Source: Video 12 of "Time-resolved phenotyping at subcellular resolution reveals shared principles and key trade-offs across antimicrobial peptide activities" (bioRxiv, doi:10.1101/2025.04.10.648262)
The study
The authors use time-lapse fluorescence microscopy to compare how various cationic antimicrobial peptides and synthetic mimics act on Escherichia coli, in sparse cells, dense populations and biofilms.

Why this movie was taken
It is one of a set in which different peptides, or none, are added to pre-formed biofilms. E. coli ATCC 25922 carrying a GFP plasmid was grown on glass for 3 h at 37°C without flow, washed, then filmed. The peptide LL-37 was added at twice its minimal inhibitory concentration (measured in dilute culture) about 1 h after filming began. Green: GFP in the cells. Magenta: SYTOX Orange, a nucleic acid dye used to report inner membrane permeabilization. Left: 3D side views of GFP (top) and SYTOX Orange (bottom); right: top view of both overlaid. Deconvolved widefield z-stacks, 0.6 µm steps, taken every 30 min; the printed clock runs from 0 to 12 h. Scale bars 20 µm.

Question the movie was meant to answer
What happens to the biofilm cells and their inner membrane integrity over time when LL-37 is added?

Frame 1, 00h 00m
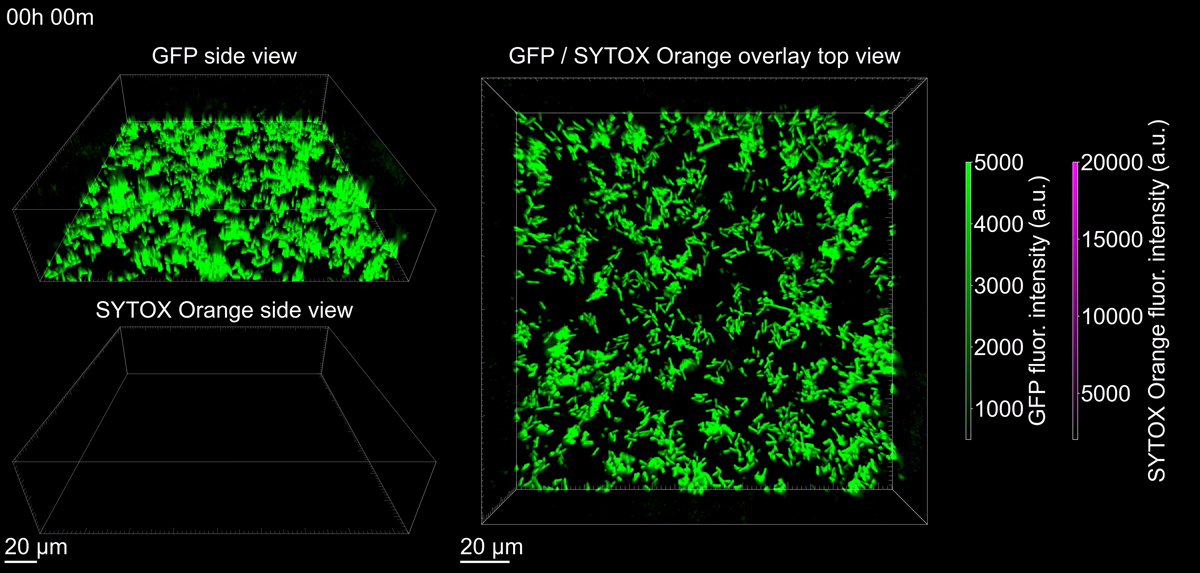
These E. coli have only begun to build a biofilm: after 3 h on glass they sit as single rods and small clusters with bare surface between them, and some clusters already rise a little above the glass, as their blurred, thicker signal suggests. Each cell is enclosed by an outer membrane faced with anionic lipopolysaccharide, a thin peptidoglycan wall and an inner membrane that holds the cytoplasm and its ion gradients. Growing cells would normally divide in place, spread over the gaps and stack upward, probably held together by adhesins and secreted matrix, which this movie does not label.

LL-37, a human cathelicidin, is a cationic amphipathic helix known to bind lipopolysaccharide, cross the outer membrane and disrupt the inner one. SYTOX Orange is kept out by an intact inner membrane and brightens on nucleic acids once that barrier fails; cytoplasmic GFP can then leak out. Because bacteria soak up peptide, a dose lethal in dilute culture may be shared too thinly among crowded cells, so the outcome here is open.

Before peptide arrives, the population looks intact: the rods retain strong GFP and none shows SYTOX Orange above the display threshold. A single frame cannot show whether they are growing.

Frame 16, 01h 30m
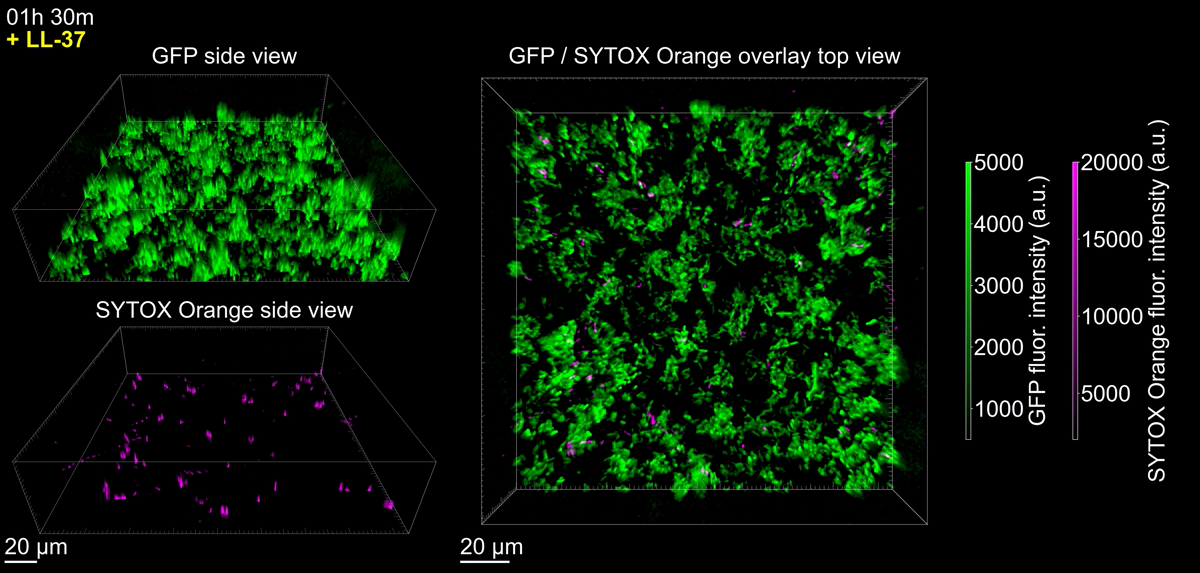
LL-37 has breached the inner membrane in only a minority of cells so far. The biofilm was still growing beforehand: its clusters widened and thickened over the first hour, as expected of dividing cells that stay attached. About 25 SYTOX Orange-positive cells or clumps appear at the first time point marked for peptide, and roughly 95 are scattered through the clusters half an hour later. An untreated biofilm in the same set shows ten or fewer, so most of this is the peptide's doing. Some stained cells still hold GFP, while others show little, consistent with leakage or a later stage of damage.

Most cells exclude the dye despite twice the dilute-culture MIC. In sparse E. coli, LL-37 at its MIC admits SYTOX Orange to nearly every cell within 15 minutes (PMC6338858), so crowding probably matters. Each hit cell is known to absorb a huge number of LL-37 molecules, which spares its neighbours, and cells late in their division cycle are hit more often (PMC6298785). Curli can also bind LL-37 before it reaches the membrane (PMC2908543); slow entry remains possible too.

The surviving rods look shorter, more granular and dimmer, but untreated clusters change in the same way at this age. Growth and crowding therefore explain the change better than peptide stress or leakage.

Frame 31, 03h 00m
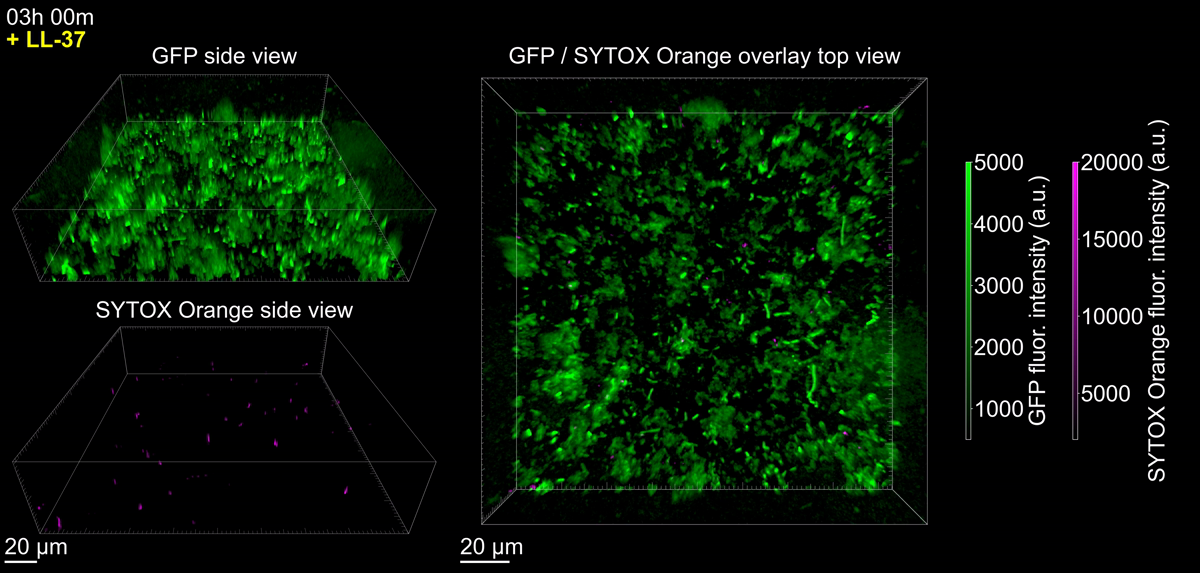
The first wave of membrane damage is subsiding, and most of the biofilm seems to have survived it. Total SYTOX Orange signal falls by more than 80% between 1 h 30 min and 3 h, while the stained cells only halve in number, to about 45 mostly faint ones. Only a minority of these sit where a stained cell was half an hour earlier, so old ones vanish while some new ones fail or settle; the damage has slowed rather than stopped. Permeabilized cells have probably detached, or lost their DNA or dye, since resealing would not readily clear bound dye. The slowing fits a peptide pool depleted by binding to cells and debris, although free LL-37 is not measured.

Meanwhile the clusters swell into softer, dimmer mounds, and a broad faint mass appears at one edge by 3 h, either new growth or a drifting aggregate. Untreated biofilms dim as much over these hours, whereas one halted by the peptide Tur1A keeps its GFP under repeated imaging. Growth dilution or oxygen-limited GFP maturation is therefore likelier than bleaching or leakage, and the scattered bright rods may be slower cells that keep theirs.

A few cells are long filaments. One was already about 14 µm long at 1 h 30 min and reaches roughly 15–20 µm by 3 h, so it probably began elongating before or as LL-37 arrived; peptide need not be the cause.

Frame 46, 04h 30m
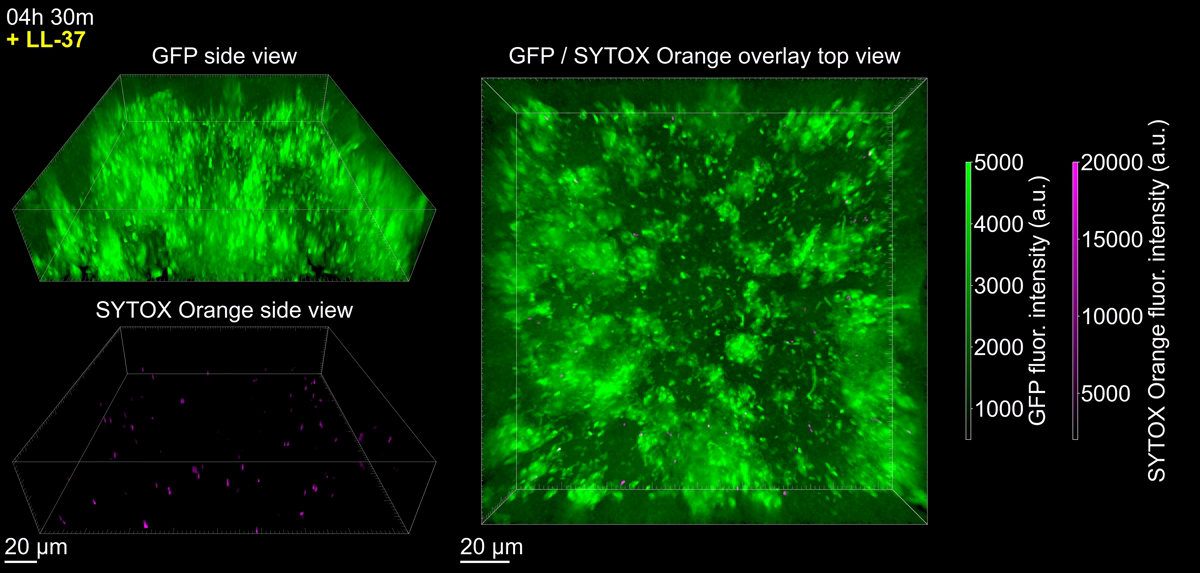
The surviving population is now expanding quickly in three dimensions, so LL-37 is not preventing regrowth, though it may have slowed it. An untreated biofilm that started with slightly less GFP made its sharpest rise between 3 h and 3 h 30 min; here the rise comes between 3 h 30 min and 4 h. In dilute cultures, sublethal LL-37 similarly lengthens the lag before growth (PMC6298785), but comparing single fields is only suggestive.

The low, dim clusters of 3 h give way to tall, bright mounds. Brighter mounds probably reflect more GFP-filled cells stacked in depth, so the earlier dimming was not a lasting loss of GFP. Some mounds appear or shift within a single half hour, too fast for division alone; cells or loosely held aggregates are probably also moving and settling. The new mounds only partly follow the old cluster pattern.

SYTOX Orange marks a few dozen scattered cells, falling to a minimum near 3 h 30 min and then climbing to about 60 by 4 h 30 min, within a much larger biomass. Low-level damage therefore continues, which fits partial peptide depletion, though tolerant survivors would look similar.

A diffuse GFP haze also fills the volume. The untreated biofilm develops the same haze with almost no permeabilized cells, so suspended cells and out-of-focus light from thick growth explain it better than GFP released by LL-37.

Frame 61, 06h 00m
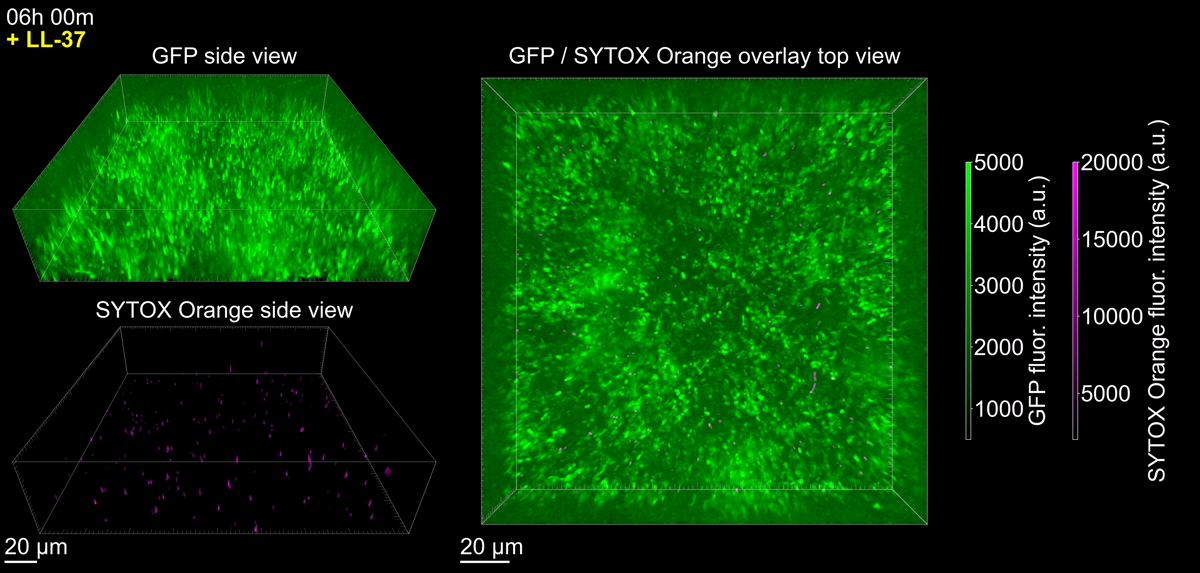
The survivors are turning from separate mounds into a more continuous lawn, while inner membrane failure, still limited to a small minority, is rising again. Most of the tall mounds are lost or flattened by 5 h, too fast for death and decay in place, so loosely held cells probably dispersed or drifted off. The rapid rise at 4 h 30 min was therefore partly temporary accumulation. The attached base need not have gone with them: in an untreated biofilm stained for matrix, much of the matrix pattern stays in place while bright GFP cells cover it. Rods then fill the gaps between clusters over the next hour, by division, settling or both. The GFP haze becomes more even, which fits unresolved swimming cells.

SYTOX Orange-positive cells more than double, from about 60 at 4 h 30 min to about 150 at 6 h, now outnumbering the first wave although each is usually dimmer. Untreated biofilm of similar GFP density shows five or fewer, so crowding alone does not explain them. Residual or re-released LL-37, or delayed death of injured cells, could.

One long filament keeps its GFP and excludes dye through 5 h 30 min, then by 6 h stains in two segments, probably separate nucleoids, and loses most GFP. It had survived hours after peptide addition and had stopped lengthening visibly. A second filament nearby stays GFP-filled and unstained, so this late failure is not the fate of every filament.

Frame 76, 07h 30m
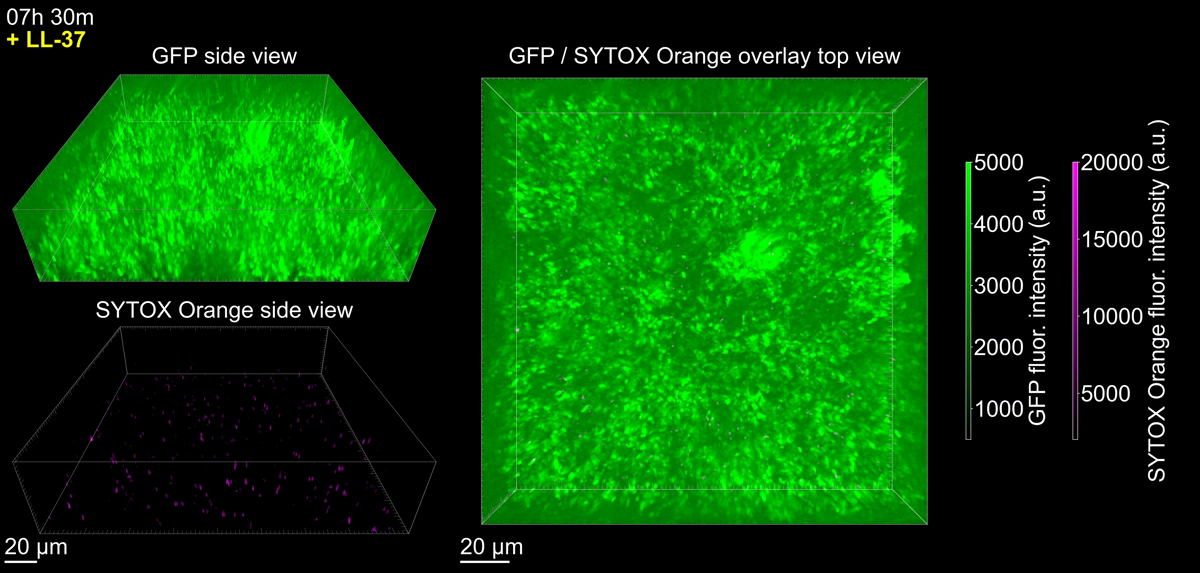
The surviving cells keep filling the lawn while a second, broader and fainter set of permeabilized cells reaches a plateau. GFP-bright rods steadily close much of the remaining space between 6 h and 7 h 30 min. SYTOX Orange-positive cells rise from about 150 to about 200 by 6 h 30 min and hold there, roughly twice the number seen in the first wave, but with less than half its total signal. They remain a small minority, and untreated biofilm shows almost none, so LL-37's effects persist for hours after it was added without stopping expansion. Their faintness could mean less DNA, partial entry of dye, or debris from cells killed earlier. Continued division is probably the main driver of filling, helped by settling cells.

The stained filament is gone by 6 h 30 min, so a permeabilized cell can detach or lose its stained DNA within half an hour. Only about a quarter of stained cells sit where one was half an hour before, against well over half in the growth-halted Tur1A biofilm. Each count is therefore a snapshot that understates cumulative damage, although the increasing biomass shows that losses are outpaced. A second long filament remains GFP-filled and unstained at 7 h.

By 7 h 30 min a dense aggregate, roughly 25 µm wide, and others at one edge have appeared within half an hour. That is too fast for local division, so they probably drifted in or gathered from suspended cells; most of their cells exclude dye.

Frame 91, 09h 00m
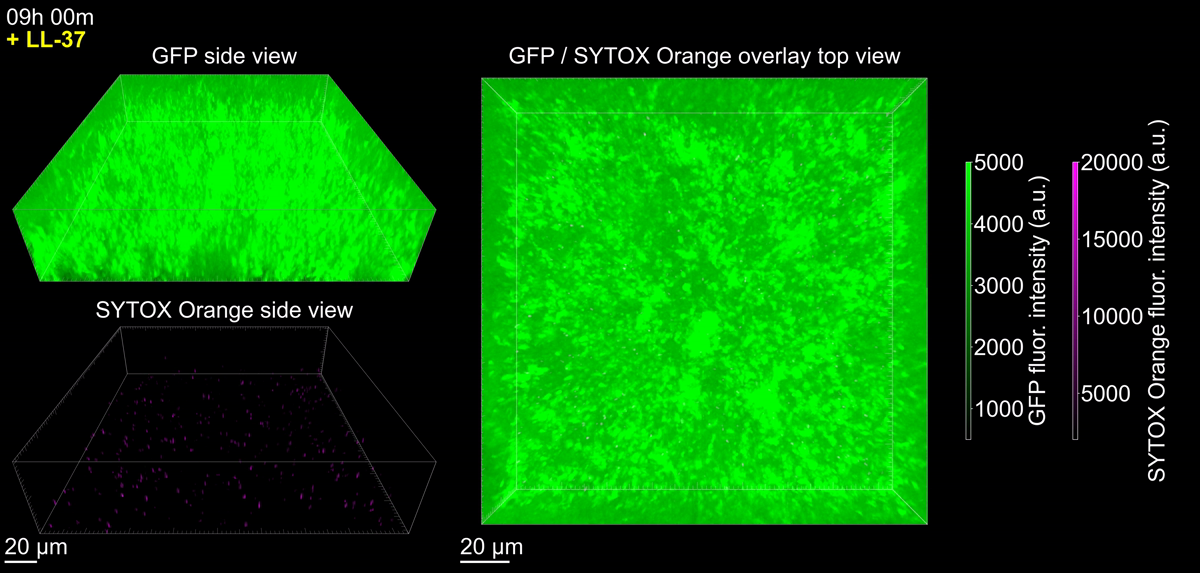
The survivors are still multiplying, and LL-37 shows no sign of regaining control. GFP rises at every half-hour step, both in the lawn and in the volume above it, until individual rods are hard to separate. This density was reached about an hour or more earlier in an untreated biofilm, so treatment may have delayed overgrowth without preventing it.

About 200 SYTOX Orange-positive cells remain at each time point, close to the largest number so far, but they grow steadily fainter. Few stay in the same place between time points, so permeabilized cells are probably still being lost and replaced, or moved around, rather than simply left over. Total GFP climbing while damage holds level argues against leakage and fits more cells, attached and suspended, though signal near the display ceiling and out-of-focus light make biomass hard to judge.

The large aggregate at 7 h 30 min is mostly gone by 8 h, and a bigger one elsewhere, about 40 µm wide, is reduced to a small remnant or gone by 8 h 30 min, supporting loose, mobile clumps rather than local growth. Several smaller clusters, by contrast, hold position from 8 h 30 min to 9 h, and a central one enlarges, so these are probably anchored and gaining cells by division or recruitment. Partial peptide depletion by the earlier biomass remains a likely explanation, but tolerance is not excluded.

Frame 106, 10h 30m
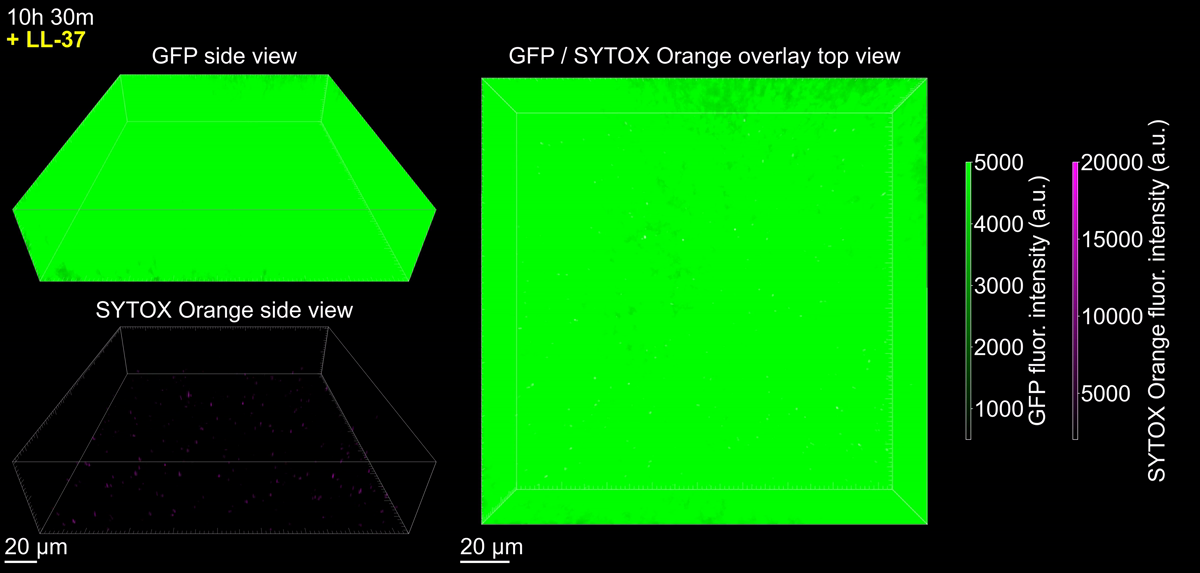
The survivors have filled essentially the whole imaged volume, so whatever LL-37 is left is not containing them, and the second set of permeabilized cells is now fading from view. By 9 h 30 min a broad, dense mass occupies one edge while much of the remaining lawn also thickens. The central cluster stays in place and widens before merging into its surroundings. The edge mass, tens of micrometres wide within half an hour, probably includes cells that drifted or gathered there, whereas the wider thickening fits division. By 10 h only a patchwork of less dense gaps remains, and by 10 h 30 min these have nearly closed.

GFP now sits at the display ceiling, so further growth or slowing would be hidden. More GFP per cell, as growth slows, could also contribute.

SYTOX Orange-positive cells, viewed without GFP, fall from about 215 at 9 h to about 110 at 10 h 30 min and lose two thirds of their total signal. Fewer failures as peptide runs out would explain this, but stained cells also fade as cecropin A-treated biofilm is overgrown, whereas they remain in the growth-halted Tur1A biofilm. Burial and light scatter, dye shared among more nucleic acid, or loss of dead cells may therefore hide some damage.

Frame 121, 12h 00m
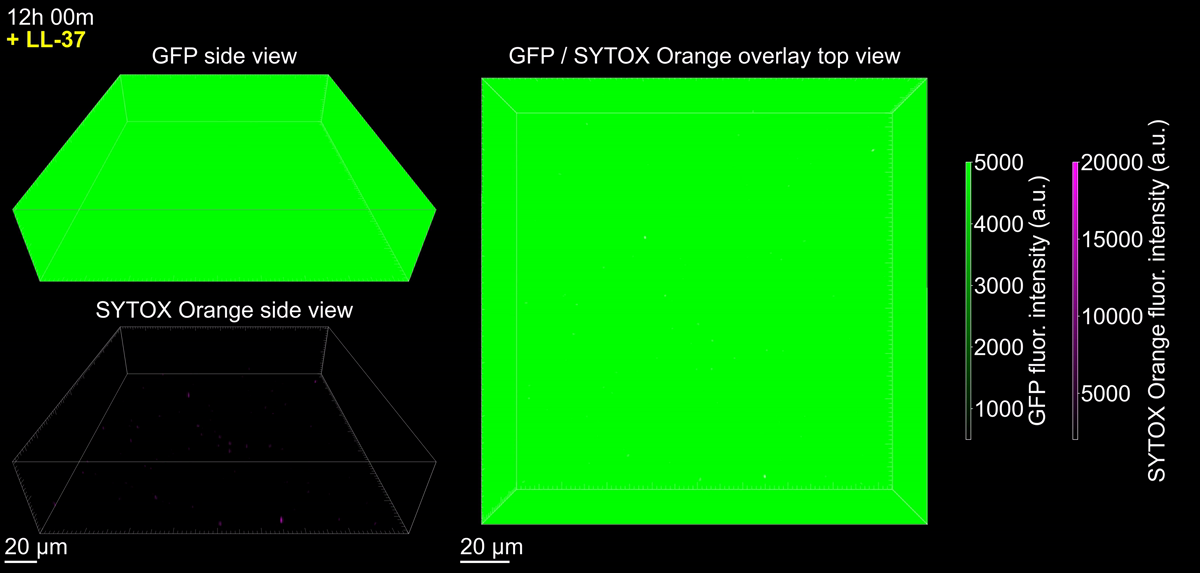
Survivors now fill the last visible gaps, and detectable inner membrane damage almost disappears. The remaining thin patches close by 11 h to 11 h 30 min, after which GFP is saturated throughout, so continued growth cannot be told from stationary phase.

The fall in SYTOX Orange-positive cells that began earlier continues, from about 110 at 10 h 30 min to 80, 40 and then 20 at 12 h, only a handful of them clear. Fewer new failures as residual peptide ran out would explain it. However, one permeabilized cell stays exactly in place from 10 h 30 min to 12 h and slowly fades, so stain is also being lost without detachment, by DNA decay, dye shortage or scattering in the thick biomass. Another stained cell appears at 12 h, so detection has not failed everywhere, yet the low count cannot be read as recovery of membrane integrity.

Overall, twice the dilute-culture MIC permeabilized a minority in a sharp early wave and a longer, fainter later one, and the biofilm outgrew both. Peptide absorption by crowded cells probably explains this and has been shown for LL-37 in liquid cultures (PMC6298785), but capture by curli, tolerance, degradation and slow penetration remain untested here.

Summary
E. coli keeps DNA-binding dyes out and GFP in with an intact inner membrane. LL-37, a cationic helix, is known to cross the outer membrane and disrupt the inner one. At 0 h the young biofilm is a patchwork of GFP-filled rods and clusters without detectable SYTOX Orange. After LL-37 arrives at about 1 h, roughly 95 stained cells or clumps appear by 1 h 30 min; total stain falls by more than 80% by 3 h, but a minimum of about 35 to 45 stained cells persists to 3 h 30 min. Meanwhile most of the population dims, as untreated biofilm also does. Tall mounds gather by 4 h 30 min and largely disperse by 5 h. Survivors form a lawn by 6 h while GFP also rises in the volume above, probably from suspended cells. A second, fainter set of permeabilized cells builds from 4 h 30 min to about 200 between 6 h 30 min and 9 h, then declines steadily to about 20 at 12 h. GFP reaches the display ceiling nearly everywhere by 10 h 30 min to 11 h 30 min, hiding any later growth. Crowded cells probably absorbed the peptide faster than it could kill them all.

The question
LL-37 at twice the dilute-culture MIC permeabilizes only a minority of cells at any sampled time, and the population outgrows the damage. The movie answers this clearly for the overall outcome, but only partly for rate and cause. The 0 h frame shows no detectable dye entry; 1 h 30 min shows the early wave and 3 h its decline; 6 h 30 min to 9 h show expanding GFP with the largest number of faintly stained cells; 12 h shows saturated GFP and few. An untreated biofilm shows ten stained cells or fewer throughout and the same dimming, haze and filling, but reaches comparable GFP one to two hours sooner; so LL-37 caused the staining and perhaps a delay, judged from single fields. A Tur1A-treated biofilm in the same set does not expand over 12 h, so expansion is not inevitable. Rapid turnover of stained cells means cumulative damage is underestimated. Stain also fades during overgrowth in a cecropin A-treated biofilm, so the late decline is not proof of recovery. Free peptide is not measured.

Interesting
1. Permeabilized cells become more numerous hours after the first wave, about 200 against 95, while each stains more weakly. Residual or re-released peptide, delayed death of injured cells, or debris could explain this. I am confident of the second rise, which untreated biofilm lacks, and unsure of its cause. Labelled LL-37 with single-cell tracking, or washing out peptide at 3 h, would test it.

2. A few cells are filaments, one already about 14 µm long at 1 h 30 min. It stains in two segments at 6 h after excluding dye for hours, while a second stays GFP-filled and unstained to at least 7 h. The early length suggests that LL-37 did not start the division block. Tracking FtsZ and nucleoids with and without LL-37 would test whether it prolongs one.

3. Mounds and aggregates tens of micrometres wide appear or vanish within half an hour, too fast for local division. Loose clumps may be exchanging with suspended cells, while the attached base may persist beneath, as matrix staining suggests in an untreated biofilm. Untreated biofilm also shows transient clumps, so peptide glue is not required. Faster imaging, non-motile mutants and DNase would help.

4. Many cells dim between 0 and 3 h, before the population brightens again. Untreated cells dim equally and growth-halted ones do not, so dilution by growth or oxygen-limited GFP maturation is likelier than LL-37 damage or bleaching. A ratiometric second fluorescent protein and single-cell growth tracking would separate these.

